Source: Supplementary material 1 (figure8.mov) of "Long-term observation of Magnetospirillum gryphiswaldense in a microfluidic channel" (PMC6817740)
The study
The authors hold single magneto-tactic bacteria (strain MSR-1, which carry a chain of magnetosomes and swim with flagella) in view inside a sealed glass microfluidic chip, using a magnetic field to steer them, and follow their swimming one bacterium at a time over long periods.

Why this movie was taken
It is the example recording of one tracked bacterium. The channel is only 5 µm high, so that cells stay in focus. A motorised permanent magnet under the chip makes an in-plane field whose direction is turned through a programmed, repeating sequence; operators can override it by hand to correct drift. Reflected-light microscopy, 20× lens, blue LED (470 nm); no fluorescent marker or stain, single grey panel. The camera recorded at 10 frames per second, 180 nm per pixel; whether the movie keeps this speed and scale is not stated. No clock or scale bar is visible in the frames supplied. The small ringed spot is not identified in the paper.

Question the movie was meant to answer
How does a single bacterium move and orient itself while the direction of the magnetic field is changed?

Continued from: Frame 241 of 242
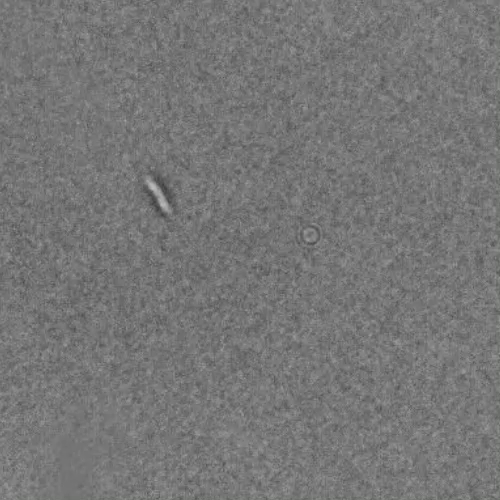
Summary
*Magnetospirillum gryphiswaldense* separates propulsion from steering: flagella push the cell along its axis, while magnetic torque on the magnetosome chain, a compass needle fixed in the body, turns that axis against viscous drag. Here one cell swam throughout with the same pole leading, and its path followed its axis without visible skidding, tracing a figure of eight. Its axis rotated about 320° in one sense up to roughly frame 41, then about 325° in the opposite sense until frame 83. Further reversals came near frames 124, 164 and 205, after similar turns of 325-335°. The sixth turn had reached about 290° by frame 241. The movie holds each camera image for two or three frames, which produces the brief halts; at 10 images per second the 101 distinct images span about 10 s, with a reversal every 1.7 s and the axis turning at roughly 200° per second. Advance continued through every reversal. Swimming speed rose by about 25% while the turning rate stayed the same, so the loops widened from a radius of about 1.6 to just over two body lengths.

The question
Largely, with limits. The cell swims forward continuously and its axis sets its path, so rotating the axis steers it. The turn past 180° (frames 54–81) excludes realignment with one new fixed field. Five evenly spaced reversals with matching angles fit a programmed field that the cell follows in step, without visible slippage. A turning rate that does not change as speed rises argues against wall-induced circling. The background light also repeats with the same cycle and turns back about one camera image before each of the cell's reversals. It probably reports the magnet moving under the chip; if so, the cell lags by about 0.1 s, or 20°. Field direction is never shown directly, so this lag is indirect and torque cannot be measured, and there is no field-off or non-magnetic control. One cell cannot show how typical this is.

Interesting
First, no backing up appears in the whole movie, even when turning reverses. The motors may be held in one state under these conditions; from other work, MSR-1 can reverse. I am confident in the observation, unsure of the cause. Longer tracks at controlled oxygen levels, with aerotaxis mutants, would test it. The same tracks could show why the cell sped up, for which the movie gives no cause.

Second, the outline alternates between S-shaped, bowed and nearly straight. A rigid helix rolling against its flagella probably explains this, though flexing remains possible. High-speed imaging with labelled flagella could compare body roll with motor rotation.

Third, the axis barely turns for one real step, about 0.6-0.7 of a body length, at all five reversals. A switch midway between two camera images would make opposite rotations cancel, so no pause is needed; a short stop of the magnet, or the cell's lag being taken up as torque changes sign, could add to it. Recording field angle alongside the cell at a higher frame rate, and at several strengths and rotation rates, would separate these and estimate the chain's magnetic moment.

